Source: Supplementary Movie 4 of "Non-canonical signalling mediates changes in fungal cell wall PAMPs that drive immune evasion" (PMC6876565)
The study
The authors grow the fungal pathogen Candida albicans under different host-like conditions, including iron limitation, and test how this affects its cell surface and its interactions with innate immune cells.

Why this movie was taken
It is one of the time-lapse recordings used to score uptake of yeast by macrophages. Primary mouse bone marrow-derived macrophages were mixed with wild-type C. albicans (SC5314) at 3 yeast per macrophage. The yeast had been grown in low-iron medium, then fixed with thimerosal and washed before mixing, so only the fungus, not the macrophages, experienced iron limitation. The supplement's title for this movie says iron limited, although its description sentence says iron replete, probably a copying slip. Companion movies show iron-replete yeast. Single greyscale transmitted-light view with no fluorescent marker; spinning disk microscope, one frame per minute, covering the first two hours of interaction. No clock or scale bar is printed.

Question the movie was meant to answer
How do the macrophages interact with these yeast over two hours, how many macrophages take up yeast, and how many yeast does each take up?

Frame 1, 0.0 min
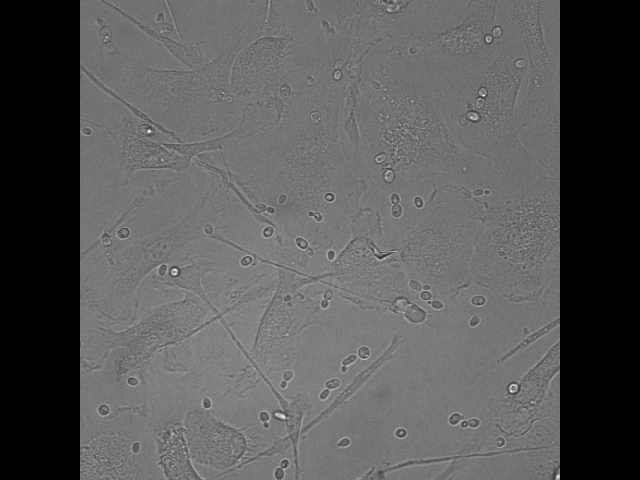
Bone marrow-derived macrophages share a dish with dead *Candida albicans* yeast, and the experiment asks how readily these phagocytes find and eat fungus whose wall was built under iron shortage. The macrophages are the broad, thin, granular cells and the stretched ones with long, slender processes, the mixed shapes expected of adherent, crawling phagocytes. The yeast are small, sharply outlined ovals, visible because their dense bodies and walls refract light. Many still carry a bud, so fixation caught them mid-division. Thimerosal-killed yeast cannot grow, form hyphae or fight back, so differences in uptake should mainly reflect the surface they present.

In other work, macrophage receptors such as Dectin-1 bind wall β-glucan and lectins bind mannan. Binding triggers actin-driven membrane to wrap the particle and close it into a phagosome. Low iron may alter how much of these sugars is exposed.

At this start point the encounter has barely begun. Most yeast lie singly or in small groups in the gaps between macrophages, while some touch or overlie cell bodies and processes. I see no clear phagocytic cup, and one transmitted-light view cannot separate resting on top from being inside. Joint movement with a macrophage will be better evidence.

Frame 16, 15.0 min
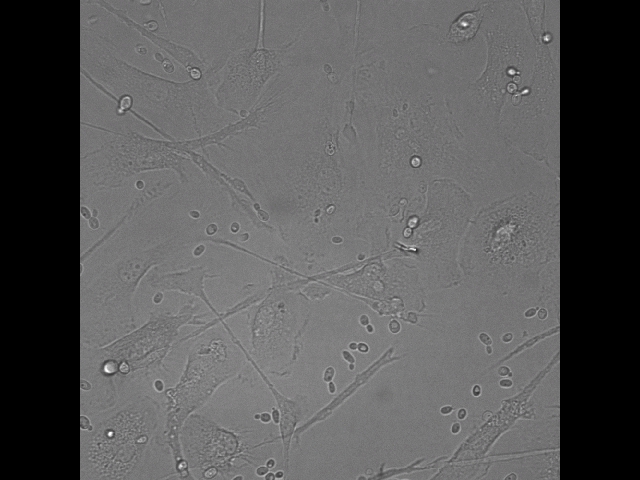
The macrophages are moving from chance contact to capture, and a few yeast are now held against their cells. Unbound yeast change place between recordings, as loose dead particles carried by fluid would. By contrast, a few stay with one macrophage: on the cell toward the upper-right corner, a pair and a neighbouring trio already present at the start draw together by about 9–10 min and then stay, two bright yeast settle on the granular macrophage in the lower-left corner by 10 min, and a budded yeast keeps to a slender process. Such retention suggests adhesion, probably through receptors gripping wall sugars, although settling could supply some of the new arrivals.

The granular macrophage in the upper-right corner contracts from a spread shape into a compact oval. A yeast first seen at its edge lies within its outline at 12–13 min, is back at the rim at 14 min and overlaps the cell again at 15 min. A yeast sealed in a phagosome should not return to the rim, so this one is probably shifting over the cell surface. Focus shifts also brighten yeast, so brightness alone does not show internalisation. Many yeast remain free.

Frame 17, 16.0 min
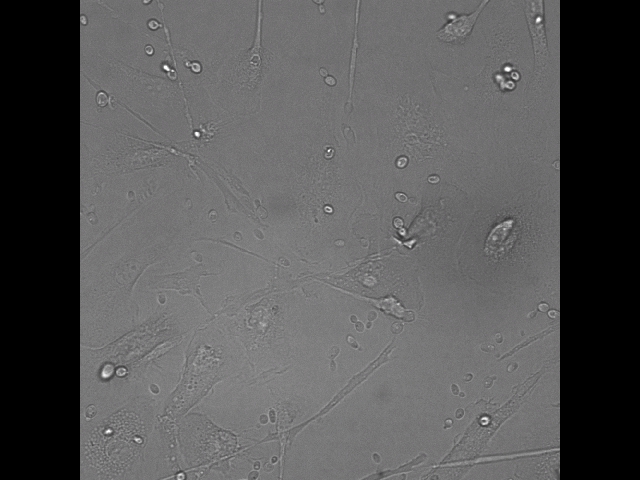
The macrophages keep hold of several yeast while the view of their bodies changes sharply. Most of that change fits a shift of the focal plane: thin cytoplasm fades, some processes near the upper edge stand out in new places, and the broad macrophage on the right shows only a compact, lens-shaped centre. Some real contraction is possible, but one minute of ordinary crawling would not reshape so many cells at once.

Retention is clearer than before. The two yeast on the granular lower-left macrophage keep nearly the same places within its outline, fitting firm binding or uptake, and the cluster on the upper-right cell has tightened, as if gathered by its membrane. A central macrophage now tapers toward a yeast pair at its edge, but no closed cup is visible.

The budded yeast on the upper-left process shifts by only about one yeast length and stays beside it, so that attachment still looks real. The yeast on the compact oval macrophage is at its rim again, which fits surface binding better than uptake.

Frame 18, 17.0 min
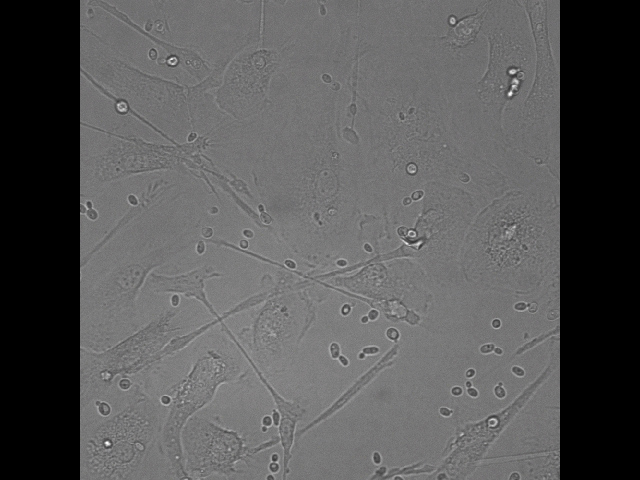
The macrophages keep the yeast they have already captured, while unattached fungi nearby change place. The granular lower-left macrophage still holds two yeast beside its nucleus. They look brighter or paler than the free yeast, which are now dark ovals, as expected if they lie at another height or within cytoplasm. Their shared fate with this cell strengthens the case for uptake, without proving it.

The upper-right macrophage also retains its cluster, now drawn from a rounded group into a short row over its spread body. Membrane and cytoskeletal movement could rearrange captured cargo this way. On the compact oval macrophage nearby, the yeast that had overlapped its body now sits just outside its margin, so it was not internalised. The central yeast pair stays put but turns, suggesting a loose tether, probably not a sealed phagosome.

The focal plane has shifted, revealing thin cytoplasm around the right-hand macrophage; the contraction suggested there was probably largely a focus effect. The long process now crossing the lower left could likewise be newly visible rather than newly grown. I see no new definite engulfment, and many yeast remain free.

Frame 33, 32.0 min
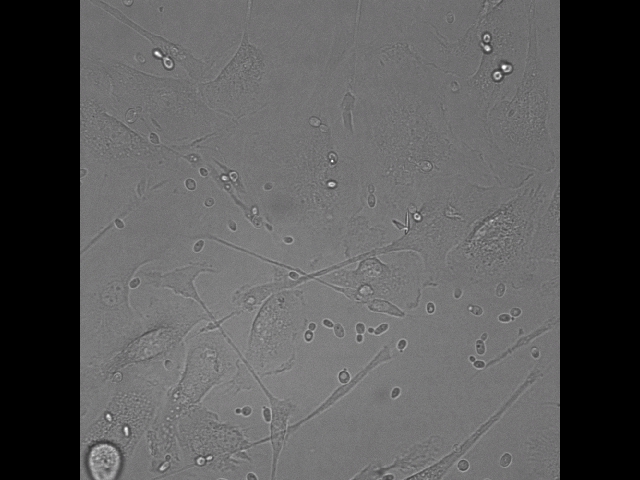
Macrophages hold several yeast for many minutes here, while unbound yeast wander. The clearest hold is on the thin process of a central macrophage: one yeast sits against its middle at 17 min and stays within about one yeast length of that spot through 31 min, so receptors probably anchor it. A second yeast near the process tip wanders about four lengths toward the cell body by 22 min, partly well off the process, and is back by the tip at 30–32 min. That return fits drift, not transport.

The upper-right macrophage's cluster separates into a pair and a trio, the groups seen at the start, so these yeast were not locked together in one phagosome. The flat macrophage near the centre keeps two bodies near its nucleus, a small bright yeast and a ringed granular body of uncertain identity. Both were there within the first minutes and have only drawn closer, so neither is a new capture. The granular lower-left cell still keeps its two, now shifted within it, as internal cargo could be, and the elongated macrophage above it holds one yeast at its tapered end.

A large, rounded cell, probably a loosely attached macrophage, arrives beside the granular lower-left cell at 21 min. Many yeast remain free.

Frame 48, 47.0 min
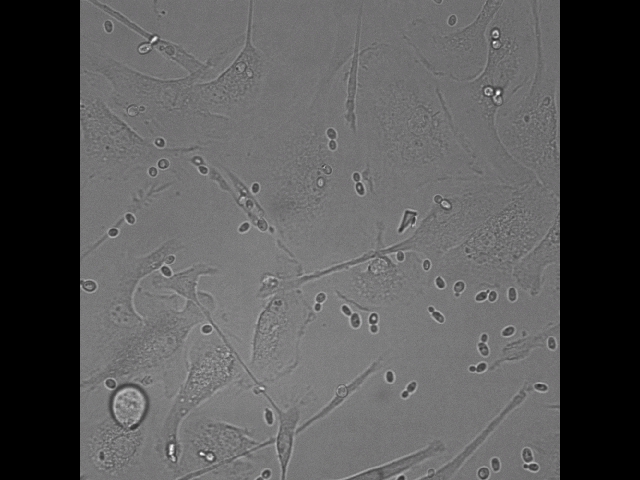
Macrophage crawling is now carrying captured yeast, most strikingly in the central cell whose thin process I described at 32 min. The yeast held on that process slides about two lengths toward the body by 34 min. The body sits still until about 37 min, then slides along the process and by 44 min has left, with the process gone. Probably the tip stayed anchored while actomyosin pulled the rear forward. Apparently the same yeast rides beside the moving body at 38–42 min, although it passes close to free yeast at 36 min.

Other cells keep cargo. The upper-right cell's pair and trio merge by about 40 min and separate again. A budded pair stays at the tail tip of the granular macrophage beside the slender process from about 38 min, and another turns in place on the macrophage near the lower edge.

The granular lower-left cell's two bright yeast fade from view at 34–36 min, and two dark ovals are there afterwards. One lies within its granular cytoplasm and one at its margin, beneath the rounded cell that has passed over it. They may have sunk into the thin cell, but the lower edge of the rounded cell could also hold the marginal one. Many yeast remain free.

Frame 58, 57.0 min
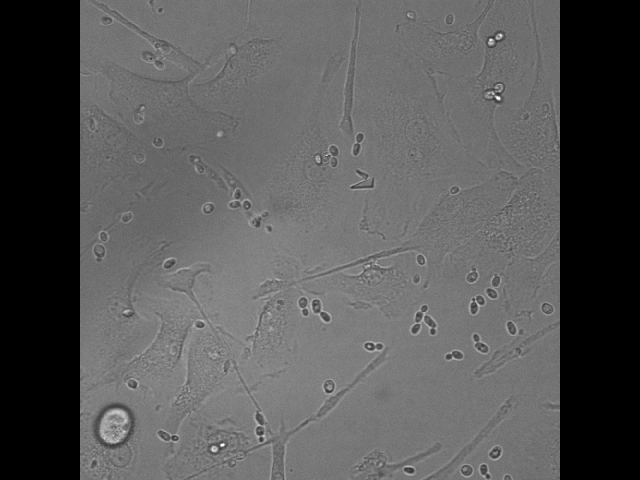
Macrophages continue to draw captured yeast inward, most clearly in the thin cell at the left. A yeast near the end of its long extension at 47 min moves along the concave margin toward the nucleus, covering about five yeast lengths. Most of that travel comes by 52 min, and by 55–57 min it has almost stopped. Its former neighbour stays outside and drifts away, so local flow is an unlikely cause. Probably receptors link this yeast to actin flowing rearward, as in HeLa cells, where bound virus is carried along filopodia at the speed of actin flow (PMC2518865), but I see no cup closing.

A small budded yeast on the long slender process also moves, with some wavering, toward the lower macrophage's body and ends beside an elongated yeast already waiting there. The granular macrophage's tail keeps its budded pair throughout, turning it at the tip without enclosing it, so attachment can outlast ten minutes before any engulfment.

The rounded cell loses its taper and shifts about one radius, covering the dark yeast at its lower edge. Uptake is possible, but simple overlap would look the same. The upper-right cell retains its cargo, and many yeast remain free.

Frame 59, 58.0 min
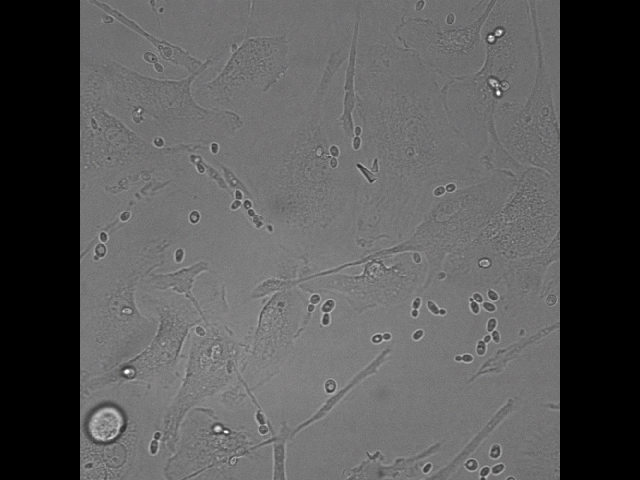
The interval works as a natural test of attachment: free yeast scatter and regroup while macrophage-bound yeast stay. Around the slender cell left of centre, a yeast trio and the yeast near its far end hold their places while loose neighbours shift, fitting firm adhesion; debris or the dish surface could also hold some.

The budded pair stays at the granular macrophage's tail tip, only turned. The triangular lower-left macrophage keeps the yeast it has held at its tapered end since before 47 min. That yeast now looks bright where it was dark, but it has flickered this way before, so focus explains the change better than membrane closing over it. The thin left-hand cell keeps its inward-drawn yeast just inside its concave margin, strengthening that case.

The dark yeast that the rounded cell had covered now lies at its rim, so its earlier apparent enclosure was probably overlap. No new engulfment is visible.

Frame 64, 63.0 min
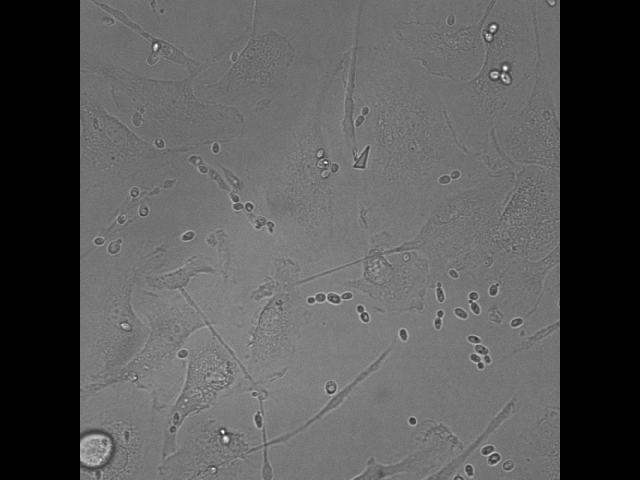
The granular macrophage beside the long slender process begins to draw in the budded yeast that its tail has held since about 38 min. The pair is still loose at the tip at 59 min, the tail becomes ruffled and lobed around it at 60–62 min, and by 63 min the body has compacted and the pair lies lengthwise within the tail's outline, with thin cytoplasm extending beyond it. Actin-driven protrusion, followed by contraction, probably brought membrane around or beneath the yeast. Small round vesicles now in the tail may be macropinosomes formed by the ruffling. I count this as the strongest new uptake candidate, although I cannot see closure.

The small budded yeast on the slender process reverses: after reaching the lower macrophage's body it climbs about four yeast lengths back up between 61 and 63 min, so its travel is not one-way. The triangular macrophage spreads its right margin while its yeast stays in the tapered end, now pale; focus could explain the paleness. The thin left-hand and flat central macrophages also keep their yeast.

The rounded cell moves away, while the dark yeast it covered stays over the granular lower-left macrophage. It is probably one of that cell's original two. Many yeast remain free.

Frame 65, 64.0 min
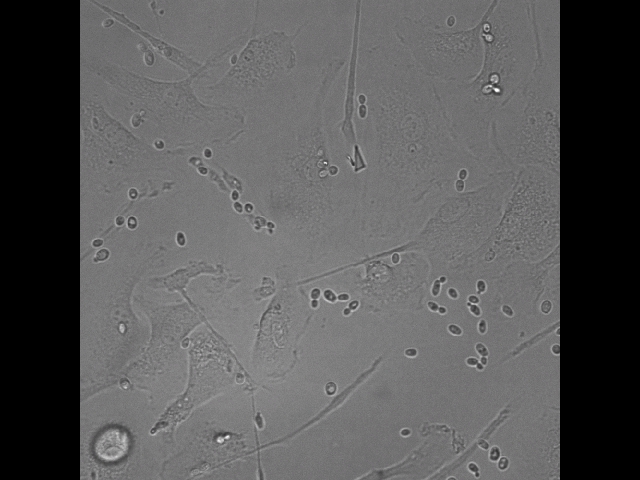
The macrophages keep their firmly held yeast while remodelling their bodies. The granular macrophage spreads a thin sheet toward the slender process and swings its narrowed tail to a new angle. Its budded yeast travels with the tail, which is what receptor-anchored cargo should do. The bud now caps the very tip, however, with little or no cytoplasm visible beyond it.

At the opposite margin, the advancing sheet meets or overlaps a round yeast, the small budded one that has been climbing the slender process. It has risen about two more yeast lengths in this minute, so the contact comes from the yeast's travel as well as from actin-driven spreading. The elongated yeast lower down has not moved.

The triangular, thin left-hand and upper-right macrophages also retain their yeast, whereas loose ones rearrange.

Correction: the tail pair fits strong adhesion or partial wrapping better than the near-complete enclosure I suggested at 63 min.

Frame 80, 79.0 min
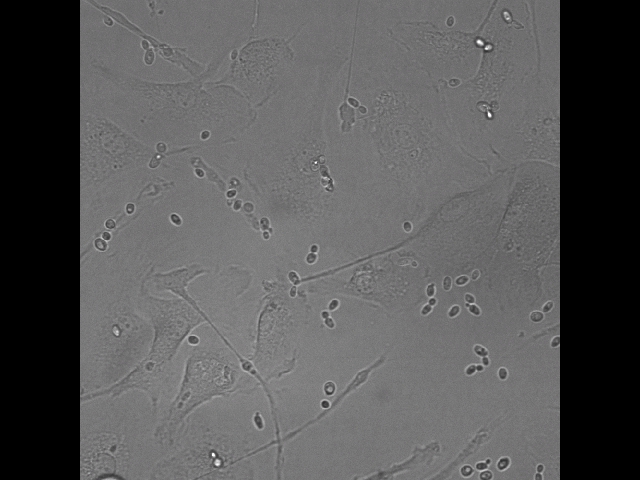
The macrophages are shifting from gripping yeast to bringing some within their spread bodies. In the granular macrophage, the budded yeast no longer caps the tail. Cytoplasm reaches beyond it by about 69 min, and both mother and bud then lie well inside the broadened cell. The triangular macrophage's yeast moves from the tapered end toward the body, mostly by 72 min, and stays there with cytoplasm on both sides. Both also lose contrast: by 79 min their bright fringe is about half that of free yeast or less, as expected when cytoplasm surrounds a wall. Actin-driven spreading, with rearward flow carrying the yeast inward, would explain this; these are now the strongest uptake candidates, although yeast beneath a spread cell could look similar.

Not all contact matures this way. Yeast over the flat central macrophage spread into a line and regroup, so at least some are probably only loosely surface-bound. The small budded yeast climbs a little further up the slender process by 67 min and then stays. That process bows away from the elongated yeast, which does not follow, so it is not attached. The rounded cell has nearly left the field, as a weakly adherent cell would, while a dark yeast remains with the granular lower-left macrophage.

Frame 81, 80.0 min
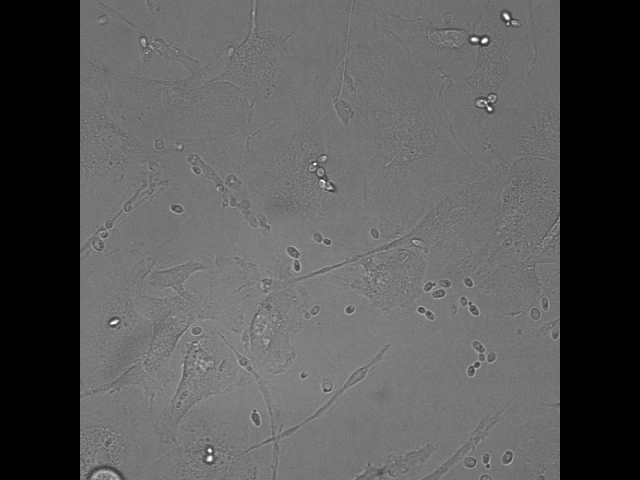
Macrophage-held yeast again stay put while free yeast scatter and regroup. The granular macrophage contracts its outline at one end and reaches its apex toward a round yeast, yet its budded pair stays in the tail with cytoplasm around it, strengthening the uptake case. Yeast lined along the two slender left-hand cells also keep their order, which fits firm adhesion.

The triangular macrophage's yeast is now only an indistinct granular patch, but it lies at the same place in the cytoplasm and much of the view has lost contrast with the focus change. This neither strengthens nor removes its uptake case.

Other contacts fail: the pair beside the compact upper-central cell has gone, so it was probably only resting or weakly bound. The macrophage beneath the long oblique process spreads outward, and an elongated budded yeast at its edge is displaced with the margin, perhaps pushed or carried by protruding membrane.

The slender process appears parted from its fan-shaped end, probably by retraction, although the focus shift could hide a thin link.

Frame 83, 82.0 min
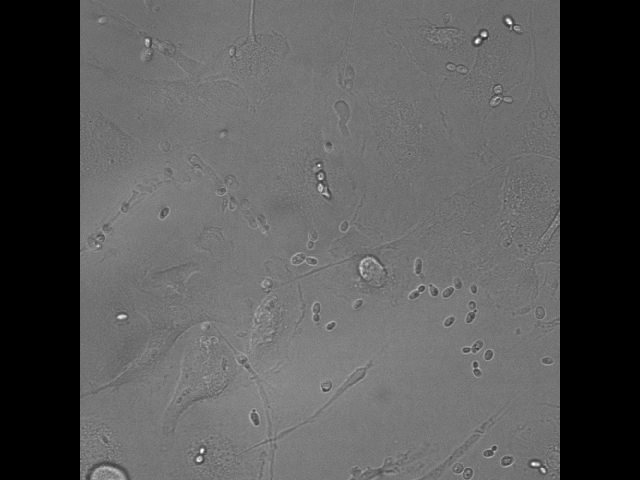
The macrophage beneath the long oblique process is rounding up. Its spread, granular body gathers into a ruffled centre at 81 min and by 82 min forms a compact, highly refractile body with a thin fringe left around it. Actomyosin contraction with loss of adhesion probably drives this, although a rounded cell settling on top could look similar. No yeast is clearly inside it, so I would not read the rounding as uptake.

The granular macrophage keeps its budded pair in the tail while its vesicle-rich centre shifts back and forth and its tail sharpens, which again fits firmly held or internal cargo. The yeast on the flat central macrophage and on the two slender left-hand cells also stay, while free yeast rearrange each minute. Those jumps leave rates uncertain.

Correction: the slender process runs unbroken to its fan-shaped end at 81 min, so the parting I reported was a focus effect, not retraction.

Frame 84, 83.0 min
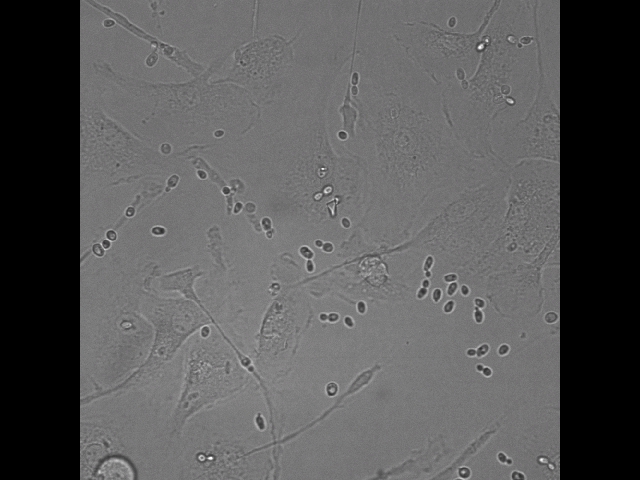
Macrophages and their attached yeast again keep their relations while free yeast regroup. A small common shift suggests stage movement, and the focal plane has changed, so I compare neighbours rather than absolute positions. The two slender left-hand cells carry their yeast in the same order, and the granular macrophage's budded pair keeps its distance from the tail tip with cytoplasm around it. Both fit firm adhesion or, for the pair, uptake.

By contrast, that macrophage's vesicle-rich centre now lies about two yeast lengths from the round yeast near its apex, while this yeast stays by the neighbouring cell's concave margin. The contact probably never progressed to engulfment. The yeast over the flat central macrophage loosen from a line into a scattered group, again fitting surface attachment rather than one shared phagosome. Within the triangular macrophage, a dim, dark yeast is again distinct in the cytoplasm, so that uptake case stands.

Correction: the macrophage beneath the oblique process now shows broad, thin cytoplasm around its refractile centre, so I overstated its rounding; focus had probably hidden this sheet, although some real respreading is possible.

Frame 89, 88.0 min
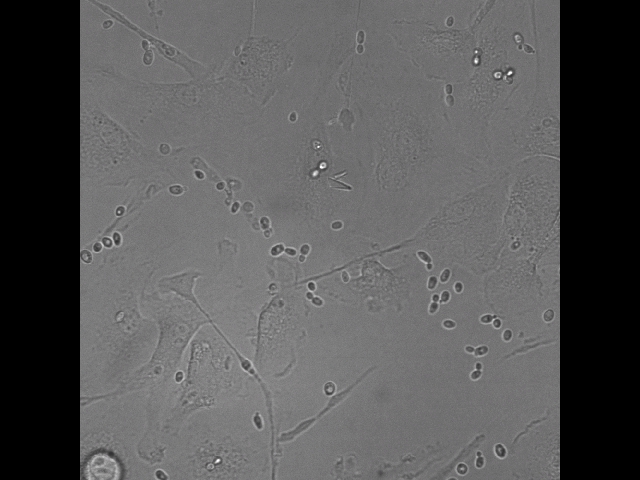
Macrophages are mainly migrating and spreading here, with little new capture. The cell beside the granular macrophage, the triangular one, pushes out a broad protrusion with a ruffled tip, advancing about one yeast length per minute from 84 min, probably by actin polymerisation, while its dim yeast stays in the body. A round yeast leaves its concave margin and shifts the same way in small, steady steps. This could be surface transport or a weak tether, but not engulfment.

The spindle-shaped cell passes its swelling along its length by 85 min; its thin end beyond the slender process is gone by 87 min, suggesting retraction. The yeast beside it does not follow, so it is probably not attached.

A yeast meets the upper-central cell at 84 min, turns bright and moves up its body, and at 88 min only a pale outline remains beside the cell. Brief surface contact with a focus change is the simplest reading; no enclosure is visible.

Correction: the macrophage beneath the oblique process progressively loses its refractile centre as its cytoplasm broadens, so its earlier rounding was probably partly real and reversible.

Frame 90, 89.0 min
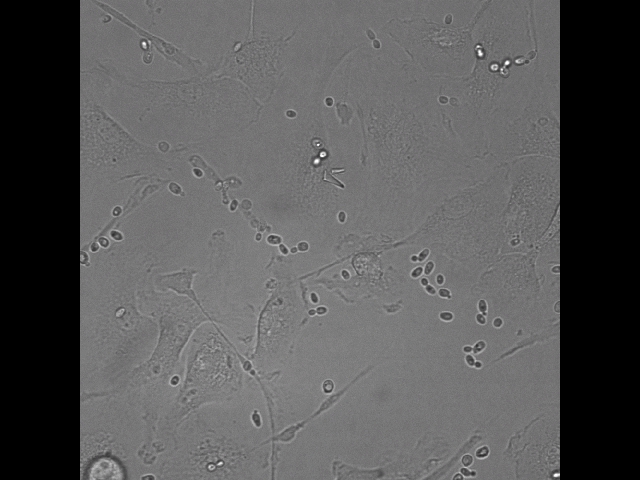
The macrophage beneath the long oblique process is remodelling again. Its vesicle-rich centre is once more compact and sharply outlined, while thin, ruffled sheets appear on both sides of the process. Actin-driven ruffling with central contraction would explain this, and sharper focus may add to the relief. An elongated yeast stays just outside the centre and a nearby trio remains ungathered, so the ruffling has produced no visible capture.

The granular macrophage broadens into a dome toward the slender process, yet its budded pair remains in the tail, still one of the better uptake cases. The neighbouring cell's ruffled tip now looks like separate lobes, and the round yeast shifts only slightly. At the upper-right cell, a budded pair now lines up with the held yeast, a new contact or merely drift.

The yeast that met the upper-central cell is distinct again, dark and just beside its upper body, so it had not been taken up; focus had hidden it.

Correction: the spindle-shaped cell's thin end is visible again beyond the slender process, so the retraction I suggested was either temporary or a focus effect.

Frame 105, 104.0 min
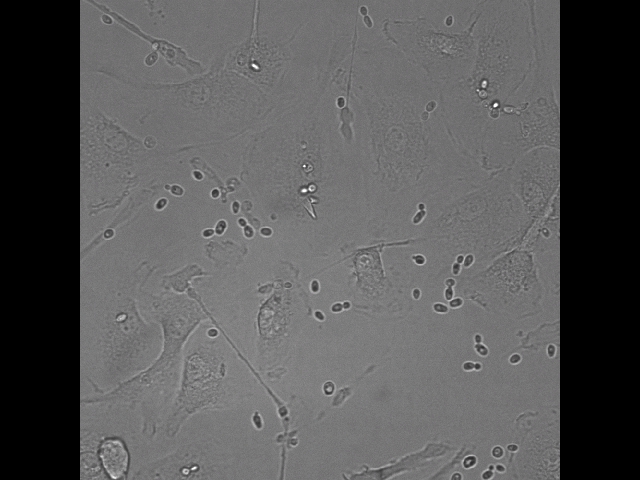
The macrophage below the upper edge, with a thin process running upward, draws a captured yeast inward. A yeast at its outer margin turns bright and moves about two yeast lengths into the granular outline, mostly by 96 min, then nearly stops. Receptor attachment followed by rearward actin flow would fit this fast-then-held pattern. It stays bright and sharply fringed, however, so carriage over the upper surface is at least as likely as enclosure.

The straightening slender process carries its small budded yeast about four yeast lengths back toward the lower macrophage, mostly between 89 and 99 min. The upper-central cell now holds a yeast at the base of its process from 90 min. On the dark-edged macrophage right of the slender process, a budded pair that approached over several minutes settles at the upper margin by 100 min. Two linked yeast from near the upper-right cell reach the edge of the macrophage beside it by 104 min. The spindle-shaped cell shortens, its neighbouring yeast staying put, and the rounded cell becomes oval.

The triangular macrophage still keeps a small, dim body inside. Many yeast remain free.

Correction: the granular macrophage's budded pair loses contrast and is no longer distinguishable after about 96 min, so its uptake remains unconfirmed.

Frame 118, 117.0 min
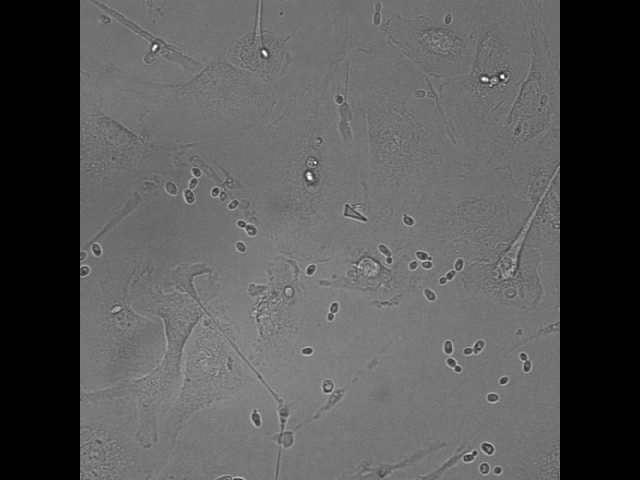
The macrophage beside the upper-right cell now gives the clearest uptake sequence. Two linked yeast touch its margin at 104 min and lie bright on it at 105 min; its surface is heavily ruffled there at 106–107 min, and by 108 min two separate dark yeast lie among its granules. Their bright fringe is about half that of free yeast, and through 117 min both keep their places in the cell. Actin-driven engulfment within three or four minutes fits; a macrophage line takes up *C. albicans* in about seven minutes, and killed yeast in about four (PMC3305454). I cannot follow each yeast through the ruffling, and no cup is resolved.

Elsewhere binding persists without enclosure. The macrophage below the upper edge, the flat central cell and the upper-central cell keep their yeast. The upper-right cell's yeast gather by about 108 min, then form a row. The dark-edged macrophage still carries its turning budded pair. The central process-bearing cell contracts by 110 min and respreads by 115 min without capture, so shape change alone does not mean feeding. Many yeast remain free.

Correction: the yeast on the far-left slender cell slides outward about three lengths, so its adhesion was looser than I claimed; those on its neighbour hold position.

